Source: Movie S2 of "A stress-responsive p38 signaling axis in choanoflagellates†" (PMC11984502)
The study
The authors treat cultures of the choanoflagellate Salpingoeca rosetta, among the closest living relatives of animals, with a library of human kinase inhibitors, and combine this with biochemistry and genome editing to ask what kinases do in these cells.

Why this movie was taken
It is part of the follow-up of individual inhibitors. Live S. rosetta cells are treated with 10 µM sorafenib, a multi-target human kinase inhibitor; separate movies show another inhibitor and a vehicle (DMSO) control. The cells are grown together with their prey bacterium, Echinicola pacifica, so bacteria are present in the culture. Imaging is differential interference contrast (DIC) with a 100× oil objective; there is no fluorescent marker. Single full-field panel, 61 frames, with a printed clock running from 0 to 60 min (about 1 min per frame). Scale bar 5 µm. The delay between adding the drug and the first frame is not stated.

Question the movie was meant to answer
Does the appearance or behaviour of S. rosetta cells change over an hour of sorafenib treatment, and if so how and in which cells?

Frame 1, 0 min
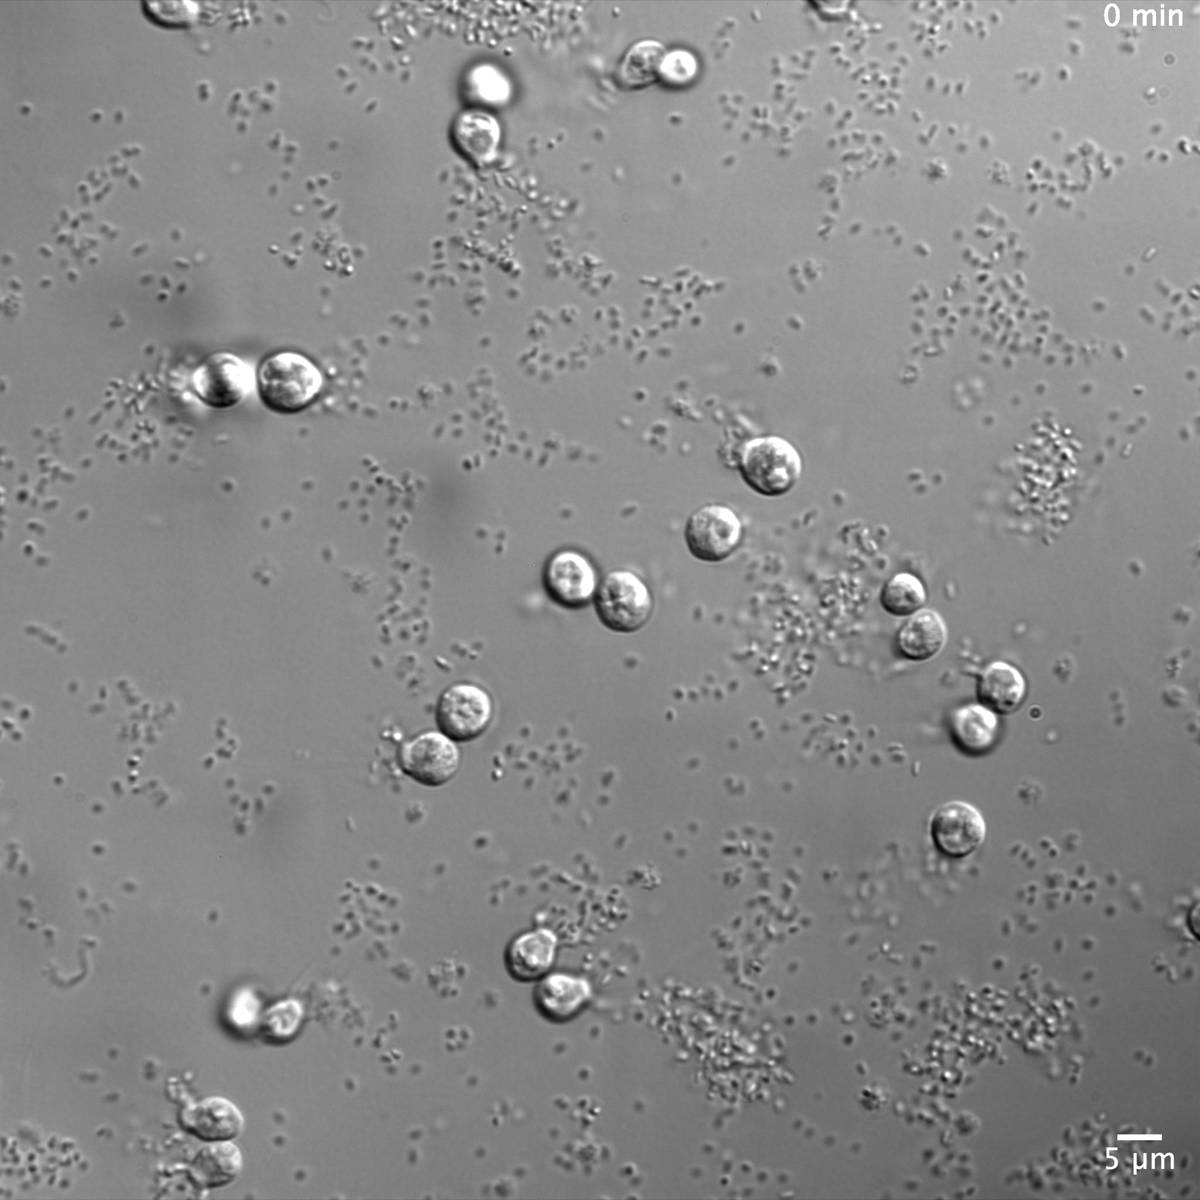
*Salpingoeca rosetta* is a bacterium-eating flagellate. Each cell normally beats one apical flagellum, drawing water through a collar of actin-filled microvilli; trapped bacteria are engulfed near the collar base and digested in food vacuoles. Sister cells can stay attached after division, forming chains or rosettes. The genome encodes many kinases, including tyrosine kinases related to those of animals. Sorafenib, which in human cells blocks RAF, receptor tyrosine kinases and p38-type stress kinases, among others, tests whether such enzymes control behaviour, shape or survival here, though one inhibitor cannot identify its target.

At clock zero the cells look intact: most are smooth-edged, round to ovoid bodies about 5–6 µm across, with granular cytoplasm that probably includes food vacuoles. Many sit in touching pairs, probably sisters that remained together after division. Several taper toward one end, where *Echinicola* rods cluster, as expected if the apical pole is collecting prey; other rods lie in loose patches between cells. Collars and flagella are not clearly resolved, so feeding cannot be confirmed. A few cells look brighter mainly because they lie out of focus. Since drug was already present for an unknown time, this is a starting reference, not an untreated baseline.

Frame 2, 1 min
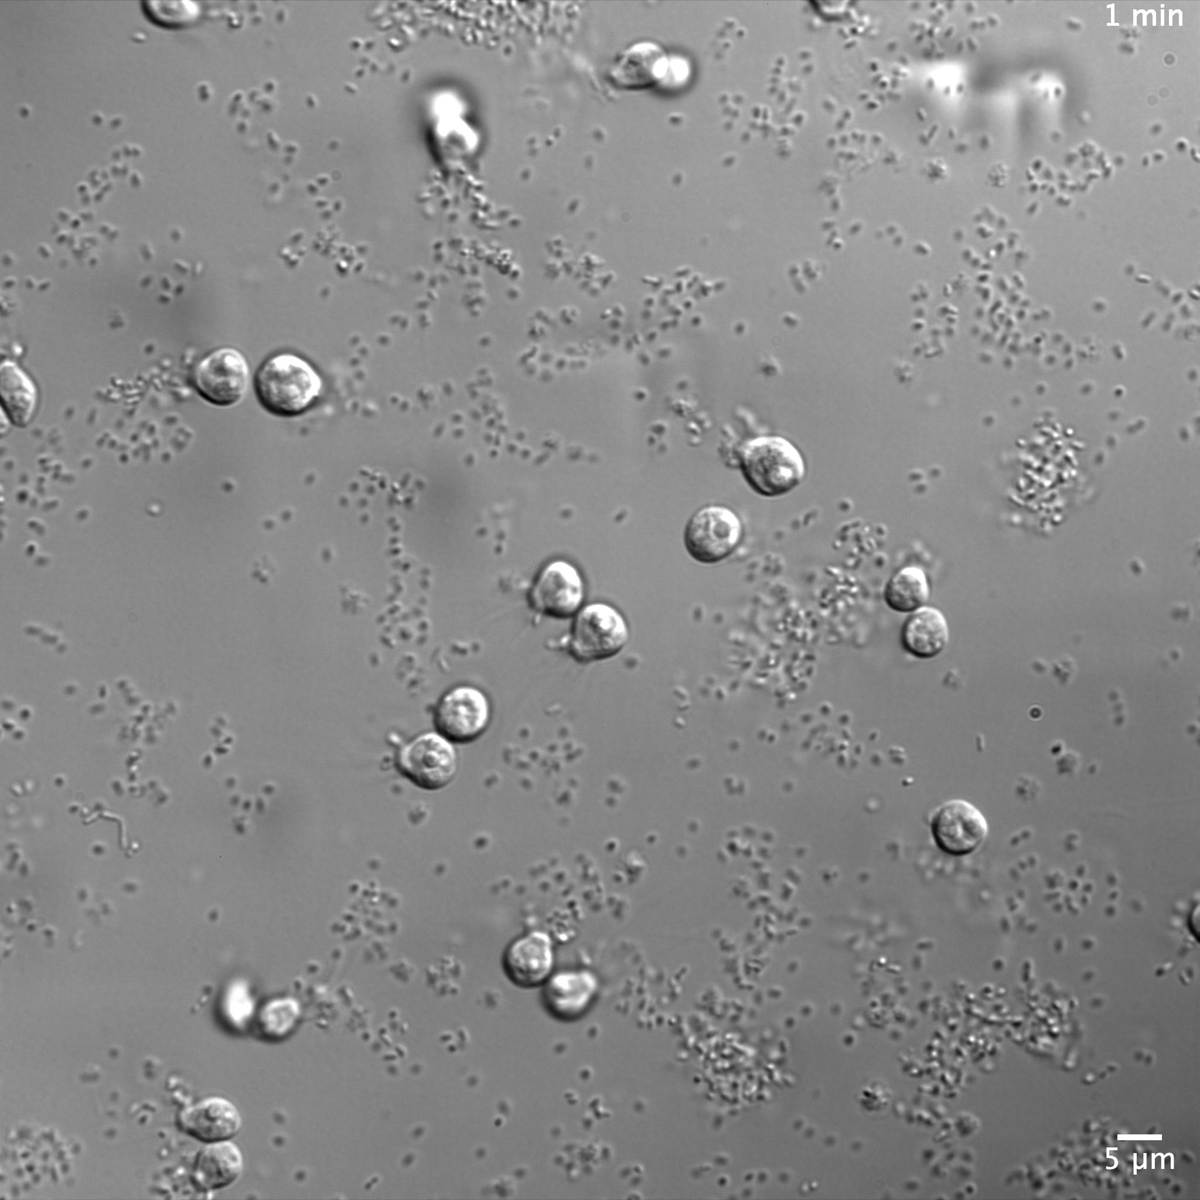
The cells are still motile and intact: flagella are probably driving several pairs to swim or turn. One pair has left its place among stationary neighbours, another cell has entered at the edge, and blurred bodies are passing above the focal plane. Nearby bacterial patches barely shift, so bulk flow is an unlikely cause.

The central pair has turned and moved while its cells stay in contact, supporting a physical attachment between them. Its reoriented cells now show tapered ends with adjacent rods, and fine lines extend from that side, probably collar microvilli or flagella. In the enlarged pair, the tapered cell now reveals a round central body, most likely the nucleus with its nucleolus, brought into view by slight rolling or refocusing rather than formed within a minute. Rods beside its apical end have rearranged, consistent with local flagellar flow, but no engulfment is visible. Cell outlines remain smooth, so there is no clear drug-induced shape change yet.

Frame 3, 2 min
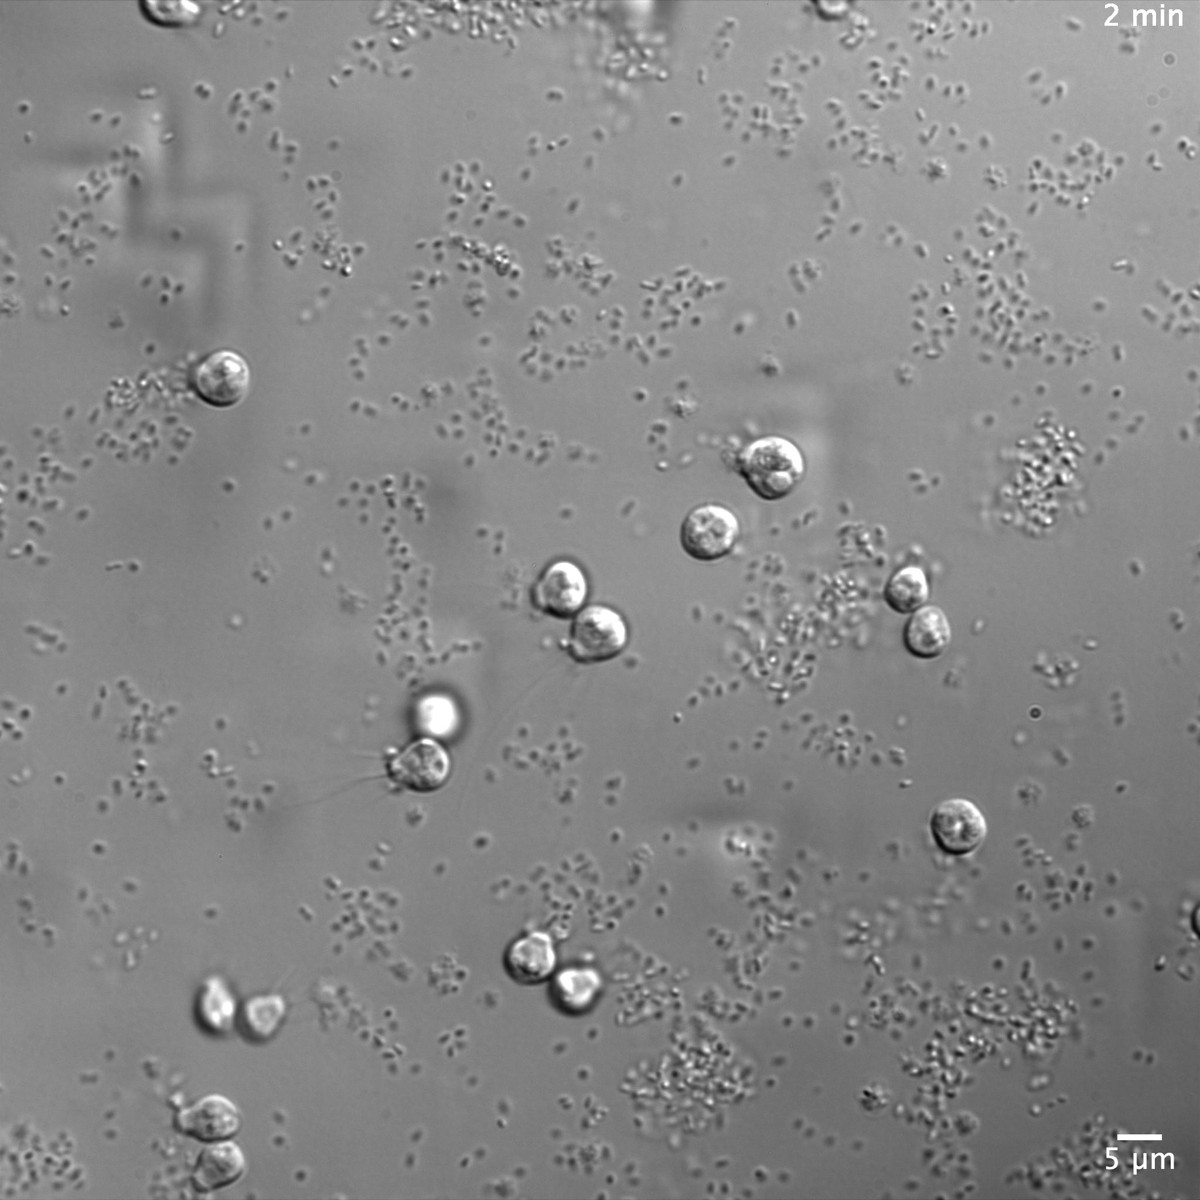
The cells are still swimming and reorienting, so an hour-long drug effect has not yet stopped motility. Several cells near the upper edge have left, and one member of the left-hand pair has gone while its neighbour and the bacteria beside that neighbour stayed put. Those two were therefore not firmly joined, and touching or closeness alone does not prove that cells are attached sisters.

The pair that showed a nucleus a minute ago has pivoted together: the upper cell has tipped out of focus, which explains its featureless brightness, while the lower cell now presents its tapered apical pole side-on. Two fine lines spread from that pole, probably the edges of the microvillar collar, with the longer one possibly the flagellum; small bodies at their base are probably captured *Echinicola*. The round central body is no longer distinct, as expected if the cell rolled. The central pair that turned earlier has hardly moved this minute. The feeding apparatus thus appears to persist, although ingestion is not visible, and in-focus cells remain smooth and intact.

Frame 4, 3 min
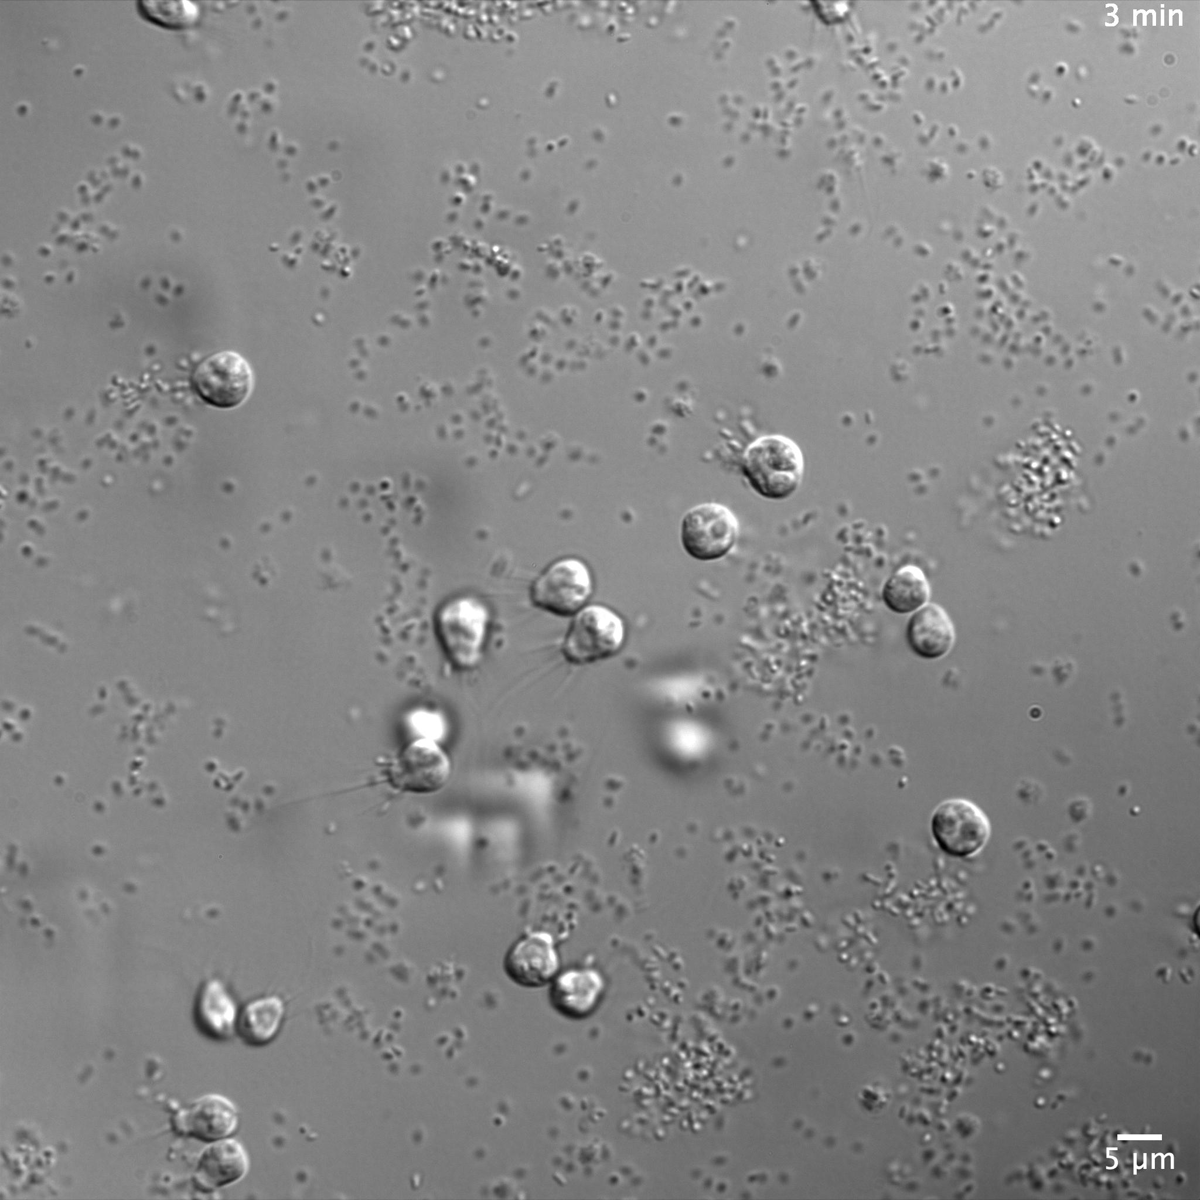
The cells are still swimming, and their feeding collars are now better resolved. A pear-shaped cell has arrived between the two central pairs with its narrow apical pole leading into fine processes, and two blurred bodies, probably swimming cells, lie above the focal plane. Flagellar propulsion therefore probably persists in at least some cells, though frames a minute apart cannot show the beat itself.

In the pair beside the newcomer, both cells now extend several diverging lines from their apical ends. Several lines per cell fit collar microvilli better than flagella alone; slight rolling or refocusing probably exposed them rather than new growth. The cell above has rods fanned out at its apical side, as expected for *Echinicola* drawn against a collar, but no rod is seen entering. Its large, smooth round compartment, probably a food vacuole, was already present a minute ago.

The pivoting pair stays in contact. In-focus cells remain smooth-edged, with no clear sorafenib effect.

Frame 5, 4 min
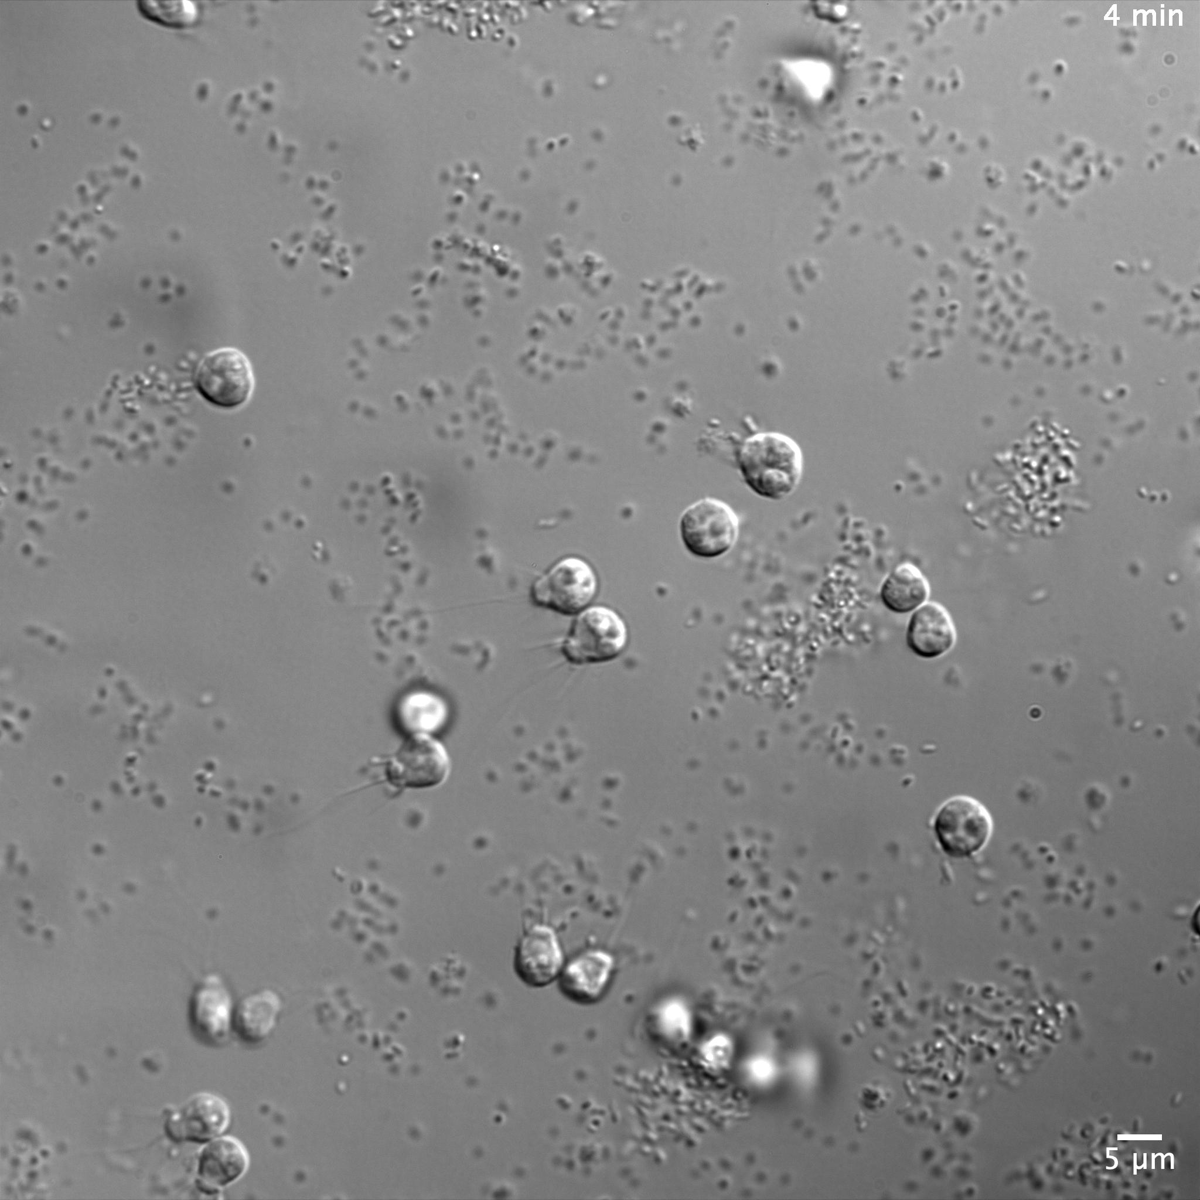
The swimming population keeps turning over: the pear-shaped cell and the blurred bodies have left, and a row of four bodies has arrived beside the lower bacterial patch. Their regular line, sloping out of focus, suggests a chain of attached sisters, perhaps one of the blurred groups seen earlier, though a minute's gap prevents tracing it. Because the surrounding bacterial patches largely held their places, flagellar propulsion remains likelier than drift.

Settled cells are mostly rolling in place. In the lower pair, one cell now shows its narrow apical pole side-on, with fine lines, probably collar microvilli, rising from its rim. The pivoting pair stays joined, and its lower cell and the upper cell of the neighbouring pair each show a small rounded bulge at the apical pole. These could be captured *Echinicola* or membrane reaching around prey, but a changed viewing angle could also expose them, and no uptake is visible. Sorafenib has still produced no consistent shape change.

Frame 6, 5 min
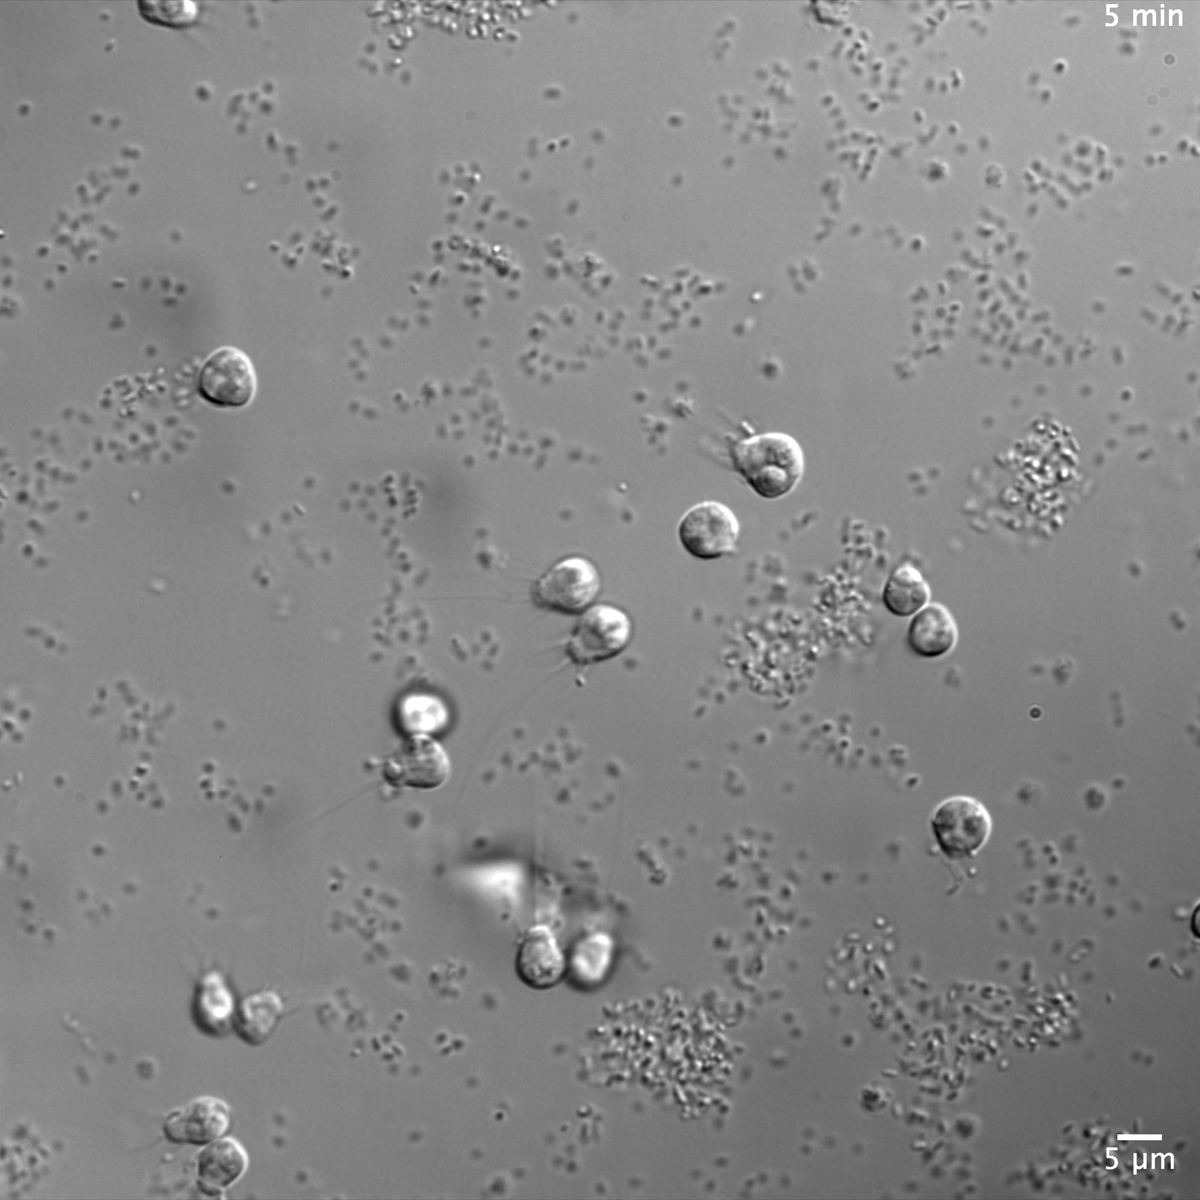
The swimming cells continue to come and go: the four-body row has left within a minute, as expected of an attached chain moving as one unit, though its departure was not seen directly. The bacterial patch beneath it remains, again arguing against bulk flow, and another blurred cell or group now lies above the lower pair.

The lower pair has rolled, with one member slipping out of focus while its neighbour shows a narrow apical neck with a long fine line beyond it, probably the flagellum. The large cell with the food vacuole now shows several processes at its apical side with bacteria among them, so its collar probably persists.

In the pivoting pair, the lower cell's apical bulge is still present and looks rounder, nearly 2 µm across, whereas the one on the neighbouring pair is no longer distinct. The persistent bulge could be membrane around prey, a bleb or the tilted apical neck; no uptake is visible. Elsewhere, cells remain smooth-edged, so one bulge is not evidence of a sorafenib effect.

